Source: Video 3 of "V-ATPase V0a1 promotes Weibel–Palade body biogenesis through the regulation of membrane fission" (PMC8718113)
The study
The authors use cultured primary human umbilical vein endothelial cells (HUVECs) to ask what isoforms of subunit a of the V-ATPase proton pump do for Weibel–Palade bodies (WPBs), the secretory granules that store von Willebrand factor and are made at the trans-Golgi network. Isoforms are depleted with lentiviral shRNA.

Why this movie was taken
It is the live-imaging view of a HUVEC given shRNA against the isoform V0a1; a companion movie (Video 2) shows control shRNA. Green is P-selectin-EGFP, a protein packaged into WPBs and used to mark them; red is mKate2-Giantin, marking the Golgi apparatus. Single panel. The printed clock, read as minutes:seconds, runs from 0 to 20:14; the file has about 86 distinct frames, so roughly 14 s apart (inferred, not stated). Scale bar 5 µm. Whether this is one optical section or a projection is not stated.

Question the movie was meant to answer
Where are the green-marked structures relative to the Golgi in a V0a1-depleted cell, and how do they behave over time?

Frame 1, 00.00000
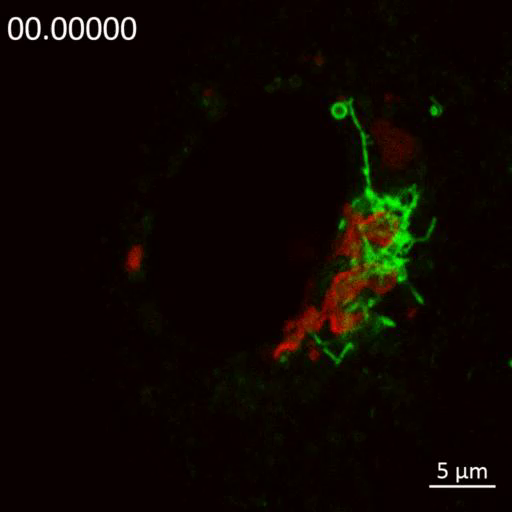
This endothelial cell makes Weibel–Palade bodies (WPBs), rod-shaped granules that hold von Willebrand factor (VWF) ready for release upon injury. Other work shows that VWF multimers pack into tubules at the trans-Golgi network, helped by the acidic lumen that the V-ATPase maintains; P-selectin is recruited there, and new granules detach and mature as they move outward along microtubules [PMC8717947]. Subunit a, in the pump's membrane sector, helps carry protons and links to the ATP-hydrolysing sector, and its isoforms differ between organelles [PMC10313074]. Depleting V0a1 therefore asks whether this isoform is needed for granules to form and leave the Golgi normally.

At the start, P-selectin is held mostly beside the Golgi. The Giantin-marked ribbon lies against a dark oval, probably the nucleus, and P-selectin fills a dense, branching meshwork along and between its outer folds, largely separate from Giantin, as a trans-Golgi or post-Golgi compartment would be. A tubule about 7 µm long runs from the meshwork along the nuclear edge, with a ring about 1.2 µm wide, probably a vacuole-like compartment, touching its tip. Short rods lie close by, but the outer cytoplasm is nearly empty of bright granules. Stalled detachment would fit, but so would continuing formation caught midway, or granules outside the focal plane; one frame cannot decide.

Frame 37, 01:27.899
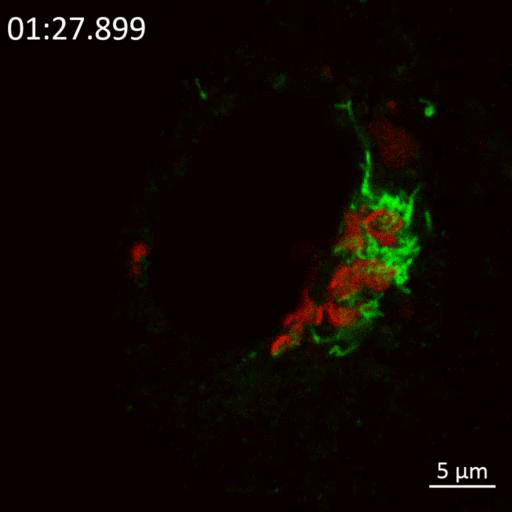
The P-selectin compartment is actively remodelling rather than frozen, yet in these 88 s it sends little cargo outward. Beside the Golgi, a bent process that first joined the meshwork becomes a separate rod by about 44 s, then stays within a micron or two. Detachment is the likely reading, though a link outside the focal plane could remain.

Traffic also appears to run inward. A bright round body, about 0.65 µm across, waits far out until 29 s and is probably the one beside the meshwork at 44 s, about 8 µm in 15 s, or 0.5 µm/s, a speed typical of dynein on microtubules. Trailing a thin tail, it backs off about 1 µm, then by 1:13 sits on the tip of a process from the meshwork. By 1:28 only a bright knob at the meshwork edge remains there, so the body has probably been drawn against the compartment; fusion or crowding could explain this.

The long tubule persists, ending in a short hook. The ring beside that hook fills in, then fades over about a minute while staying in place, so it is probably a separate compartment slipping out of focus.

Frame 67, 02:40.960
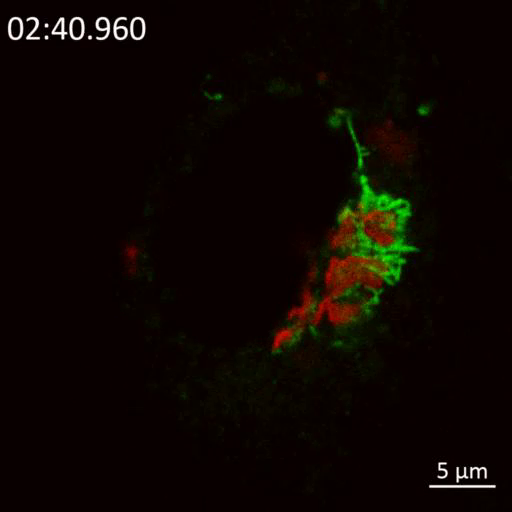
The P-selectin compartment keeps reshaping, but nothing visibly leaves it for the outer cytoplasm. Thin processes come and go at its outer edge: one about 2 µm long at the upper meshwork lasts to 2:12 and is lost by 2:26, when another about 1–2 µm long projects from mid-meshwork. Such reversible extension fits microtubule motors pulling pliable membrane without a completed scission. By 2:41 the edge resolves into small loops, which could be bent tubules or the rims of swollen compartments.

The long tubule kinks near its base at 1:42, then straightens with bead-like swellings and side branches but no lasting break. The round compartment reappears dimly beside its hooked tip from about 2:12, in its old place, which confirms that it persisted out of focus.

Inward traffic appears to continue across the Golgi. A bright round carrier at the lower meshwork at 1:42, probably the inbound body seen earlier, moves about 3 µm inward over a Giantin lobe by 2:12, then shifts under 1 µm and disappears by 2:41. The separate rod is also gone by 1:57; focus loss or rejoining is possible, so its apparent detachment cannot be counted as export.

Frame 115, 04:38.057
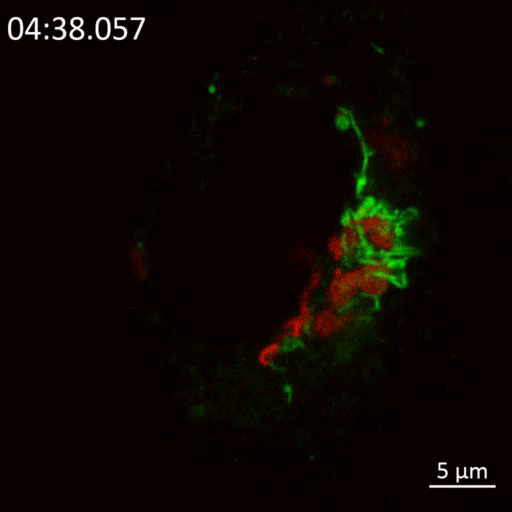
The cell now shows its best candidate for export, a single slow one. A short P-selectin-bearing body appears just beyond the lower Golgi tip at 3:54, where short rods had lain nearby since about 2:55, and by 4:38 it has moved about 2 µm outward as a round head with a short tail. At roughly 0.05 µm/s, its net speed is well below sustained kinesin runs, so pauses, diffusion or tethering are likely; its origin in one of those rods is a guess.

The bulk of P-selectin stays on the Golgi's outer face. Its loops lengthen into hairpins and parallel processes that persist between frames, suggesting bent or paired tubules that extend without being cut off.

The long tubule's base swells, and by 4:08–4:23 a narrow gap separates it from the meshwork. This may be scission, or a link out of focus, but the tubule does not travel away. The round compartment at its tip persists and brightens, staying within about 1 µm of the hook.

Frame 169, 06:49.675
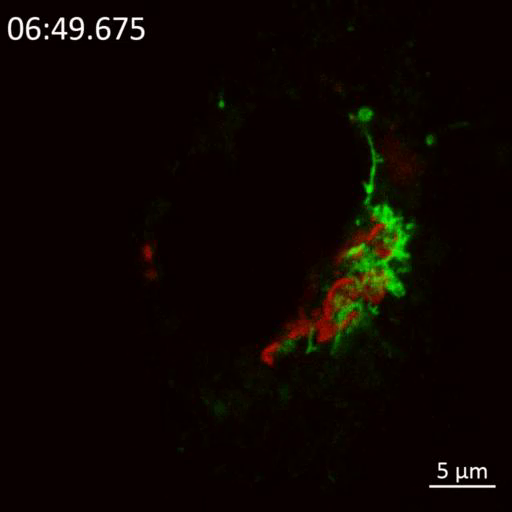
P-selectin-bearing membranes stay active but still deliver almost nothing outward, and the export candidate loses support. The tailed round body moves about 2 µm farther out by 5:22, returns that distance between 5:36 and 5:51 (about 0.13 µm/s), then drifts about 1 µm out again by 6:20. At 6:50 only a faint blur remains near its last place, so it probably lies above or below the focal plane. Such back-and-forth motion fits tethering or opposing motors better than a sustained outward run.

The long tubule meets the meshwork again through a looped base by 6:06, so the earlier gap was not lasting scission. Its outer half fades after 5:22 and is back at 6:50. Meanwhile the round compartment shifts about 2 µm across the tubule's tip and at 6:20 is a hollow ring about 1.2 µm wide. P-selectin is a membrane protein, so this indicates a lasting vacuole-like compartment, its filled look probably a different focal level. Impaired pump function might promote such swelling, but one cell cannot show that.

Hairpins persist until 6:20. At 6:50 Giantin ribbons and P-selectin look abruptly rearranged, with new processes by the lower Golgi; distant structures change too, so a focus shift probably contributes.

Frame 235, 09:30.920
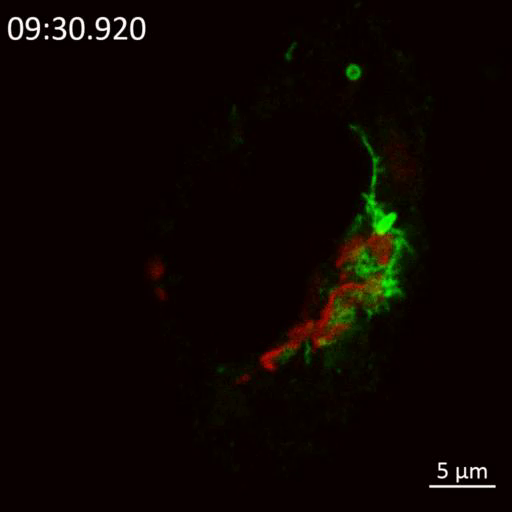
A tailed P-selectin-bearing carrier now travels back to the Golgi. The export candidate leaves a dim trace 4–5 µm out, clearest at 7:33; a round head with a thin tail sharpens beside that place at 8:32–8:47, then moves about 3 µm inward by 9:16 (about 0.1 µm/s), tail leading, and merges with a lower Golgi process by 9:31. If it is the same body, its outward trip ended in return. A second body, seen from 7:48 about 4 µm beyond the lower Golgi tip, barely moves and fades.

A plump, granule-like body comes into view beside the upper Golgi. It brightens in place from about 8:17 and by 9:31 is the brightest structure in the cell, nearly 2 µm long and almost 1 µm wide, at the end of a wavy tubule. The vacuole-like ring, faint from 7:19, brightens over the same 75 s, so a shift in focal level explains at least part of this; cargo condensing into an immature granule remains possible.

The ring also moves away from the tubule at about 0.04 µm/s, ending about 4 µm from its tip, so it is an independent compartment. At 9:31 a small Giantin-bearing fragment lies about 1.5 µm beyond the lower Golgi tip.

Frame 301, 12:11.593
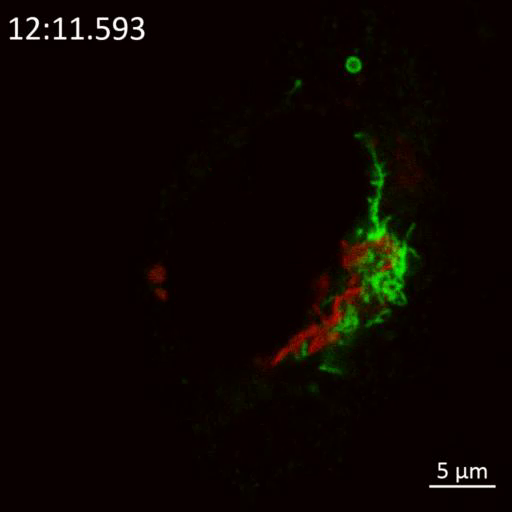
The cell holds its brightest P-selectin-bearing body beside the upper Golgi for over two minutes rather than sending it outward. The body alternates between nearly 2 µm long and a rounded spot, shortest at 11:13, and changes angle. That fits a fairly rigid, granule-like body turning partly end-on while tethered; it shows no steady growth that would suggest cargo loading. It dims in place from 11:57 and only a weak patch remains at 12:12, which favours focus loss over departure.

Export gains a better candidate below the Golgi. A round head, about 0.6 µm wide with a thin tail, appears at 10:58 about 1.6 µm from Giantin, moves 2 µm outward by 11:13 (about 0.15 µm/s) and creeps 1 µm farther by 11:57, reaching about 4.5 µm out. It emerges close to where the earlier carrier merged, so re-export of the same body is possible. At 12:12 only a dim body lies in that region, and a separate rod appears by the lower Golgi.

The Golgi itself sheds a Giantin-bearing fragment, or one passes through the plane: between 9:31 and 10:00 it runs about 5.5 µm outward (0.19 µm/s), then fades.

The long tubule persists with short side branches, and the ring stays about 5 µm from its tip.

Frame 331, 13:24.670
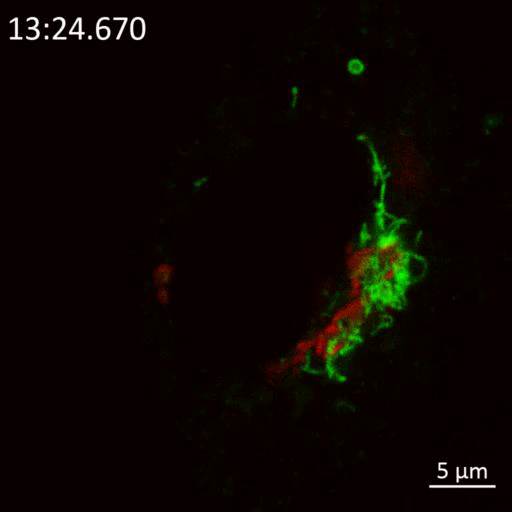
The P-selectin-rich body beside the upper Golgi has not been exported: it is back by 12:26 and bright at 12:41, nearly 2 µm long in its old place. It fades by 12:55 just as the long tubule, dim at 12:41, sharpens again, so body and tubule probably lie at different depths, and focus explains the comings and goings better than cargo loading or release.

The tailed carrier below the Golgi also persists. At 12:41 it is sharp again about 0.5 µm from where it was last sharp, then dims in nearly the same place, so it probably paused there, drifting through focus.

A rod below the lower Golgi now appears as the foot of a process continuous with the meshwork, so it was probably attached all along. An arc nearly 3 µm tall bows from the outer edge by 12:55 and persists, another sign of flexible tubules growing or bending without visible scission.

A few P-selectin-bearing rods lie around the nucleus, away from the Golgi. They hold within about 1.5 µm, one swinging its tail, as tethered granules might. The cell therefore has some detached carriers, but none is seen leaving the Golgi in this interval.

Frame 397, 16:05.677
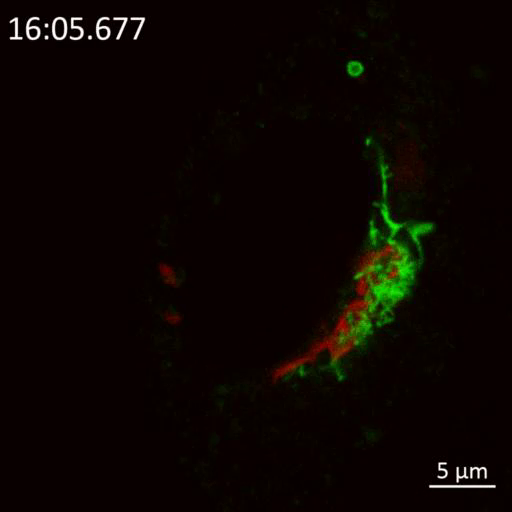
The cell now makes its clearest outward delivery. A round, tailed P-selectin-bearing carrier is sharp at 13:39 about 4 µm from Giantin, moves 1.7 µm by 13:54, then nearly 4 µm by 14:08 (about 0.26 µm/s) and 2 µm more by 14:23. It then stays within about 0.2 µm until 14:52 and is absent from 15:07. A microtubule motor run, probably kinesin, ending in capture or a pause would fit. It is probably the carrier that lingered below the Golgi, since it has the same size and tail and appears within about 2 µm of that place, but the link crosses dim frames.

Most P-selectin stays behind and reorganises. The long tubule's base becomes a bent, forked trunk by 15:36. The outer arc is gone by 15:07. A thick wedge about 2 µm long and 1 µm wide then sharpens near the fork from 15:36 to 16:05, with a thin curved process running back to the meshwork; a plump granule rising into focus, merging tubules or a pulled-out sheet could each produce this. From 13:39 a rod also lies across the inner Giantin ribbon.

The vacuole-like ring stays put, and the two Giantin-marked bodies across the nucleus separate from about 1.7 to 3.4 µm.

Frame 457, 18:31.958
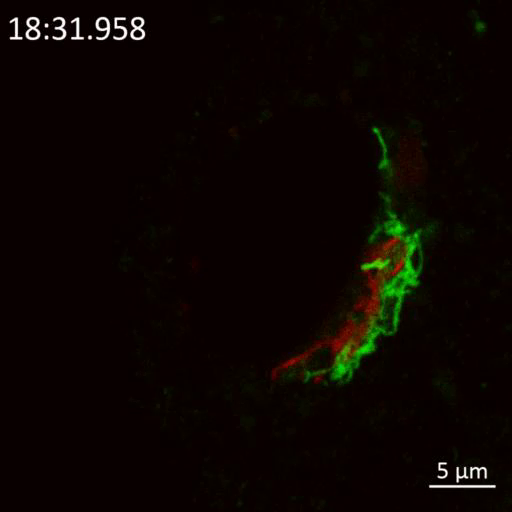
P-selectin still accumulates beside the Golgi as tubules and loops, and again no carrier is seen leaving. The thick wedge and the vacuole-like ring hold their places until 17:18, then both blur at 17:33, just as the Giantin-marked bodies across the nucleus dim. Such simultaneous changes suggest a focal shift, so the sudden opening of the meshwork into loops is probably not all remodelling. The wedge stays faintly visible in place, favouring a lasting body over a membrane sheet that retracts. From 18:02 a hairpin on the outer edge lengthens from about 3 to nearly 4 µm by 18:31, consistent with motors pulling on tubules that remain attached.

A rod about 2 µm long, crossing the inner Giantin ribbon, stays put throughout. It could be a granule-like body held at the Golgi, or a tubule seen lengthwise. The long tubule fades midway, but its outer segment does not depart, so scission is unproven.

Two round bodies appear far out at 17:33; one is not seen again, the other shifts about 2 µm, then stays. Neither can be traced to the Golgi.

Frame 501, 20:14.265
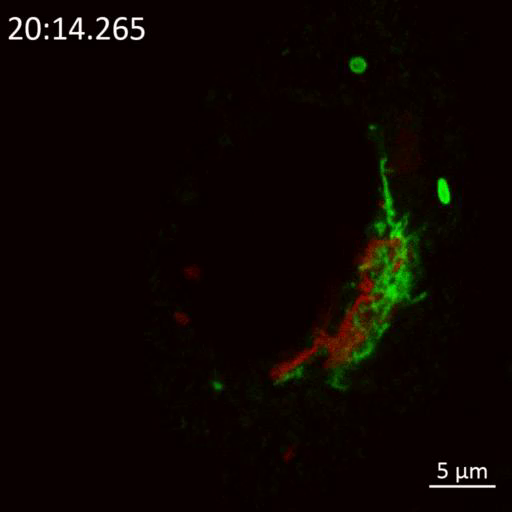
The cell closes with its best candidate for release from the Golgi area: an elongated P-selectin-bearing body lies against the outer edge of the upper meshwork at 18:46, then stands clear by 19:01, about 2.3 µm away (0.16 µm/s). It creeps about 1.3 µm farther by 20:14, rocking like a rigid, loosely tethered granule. At about 2 by 0.9 µm, it resembles an unusually plump WPB. It leaves from the spot where the thick wedge had lain for over two minutes at similar size and angle, so the wedge was probably this same body, held and then released; scission itself was not resolved, so it may already have been free.

The ring and the Giantin bodies across the nucleus return together at 18:46, confirming a focal shift, so the inner rod's fading need not be departure. The ring still sits about 5 µm from the tubule's tip. A Giantin-bearing fragment below the Golgi moves about 2 µm outward between 20:00 and 20:14, so some Golgi-derived traffic continues too.

Most P-selectin remains Golgi-adjacent, extending a short outer process. V0a1 depletion has therefore not abolished carrier movement here; how often granules are released cannot be judged from this one late event.

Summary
WPBs normally form at the trans-Golgi network, where an acidic lumen kept by the V-ATPase helps VWF pack. In this V0a1-depleted endothelial cell, most P-selectin stayed in a tubular meshwork on the outer side of the Giantin-marked Golgi throughout. The membrane was active: processes extended and retracted, loops lengthened into hairpins by 4:38, and a tubule about 7 µm long along the probable nuclear edge persisted in changing form, its outer part dim at the end. A ring-shaped compartment near its tip moved off from about 8:17, so it is separate.

Traffic was sparse and ran both ways. One round carrier probably moved inward at about 0.5 µm/s (0:29–0:44) and reached the meshwork. Another moved out from 3:54, went back and forth, and probably returned to the Golgi by 9:16. A similar tailed carrier appeared near the Golgi at 10:58, paused 4–5 µm out, and probably ran outward at 13:54–14:23, peaking near 0.26 µm/s. A plump body stayed beside the upper Golgi around 8:47–12:41. Another lay at the meshwork edge from about 16:05, and separated at 18:46–19:01. Repeated focal shifts make some appearances and losses uncertain.

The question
Location is clear, and the control movie sharpens it. In seven sampled frames, 74–94% of the bright P-selectin signal lies within 2 µm of the Giantin-marked Golgi in this cell, against 3–10% in the control, where it marks slender rods throughout the cytoplasm. Only 1–5 separate bright P-selectin structures lie more than 2 µm from the Golgi here, against 48–70 in the control, which shows no comparable meshwork.

Behaviour is also visible: membranes reshape and extend but seldom separate, and plump bodies remain near the Golgi for minutes. The outward runs and the separation at 18:46–19:01 show that movement is not abolished. Together this fits failed or slowed release from the Golgi area. It is one cell against one cell, so differences in P-selectin expression, granule stock or focal plane could contribute, and scission was never resolved. More cells, full-depth imaging and V0a1 rescue would test the cause.

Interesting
The long tubule persisted for 20 minutes with beads and side branches. It may be a carrier that fails to undergo scission, or an ordinary stable tubule. Persistence is fairly certain, the cause is not. Photobleaching its base would test continuity; VWF staining and electron microscopy would show whether it is packed with cargo.

The P-selectin ring, about 1.2 µm wide, could be a swollen endosome, an immature granule or a misshapen WPB. I am confident it is a separate compartment; its filled look at times is probably focus. VWF, endolysosomal markers and a pH sensor would help identify it.

The body released last, about 2 by 0.9 µm, is about twice as wide as the control rods measured (median width about 0.4 µm), and the bright body beside the upper Golgi at 9:31 was similarly plump. Blocking the pump or depleting another subunit, V0d1, makes WPBs less elongated [PMC9242466], so poor VWF packing is plausible; granule fusion could also widen them, and near-saturated brightness may exaggerate the width. Confidence in the cause is low. Electron microscopy across many control, depleted and rescued cells would test this.

Small round carriers about 0.65 µm wide with thin tails made most of the journeys in both directions. They could be immature granules, or endosomes carrying P-selectin. One may have shuttled out, back and out again, but dim frames break the track; faster imaging through the whole depth would settle it.

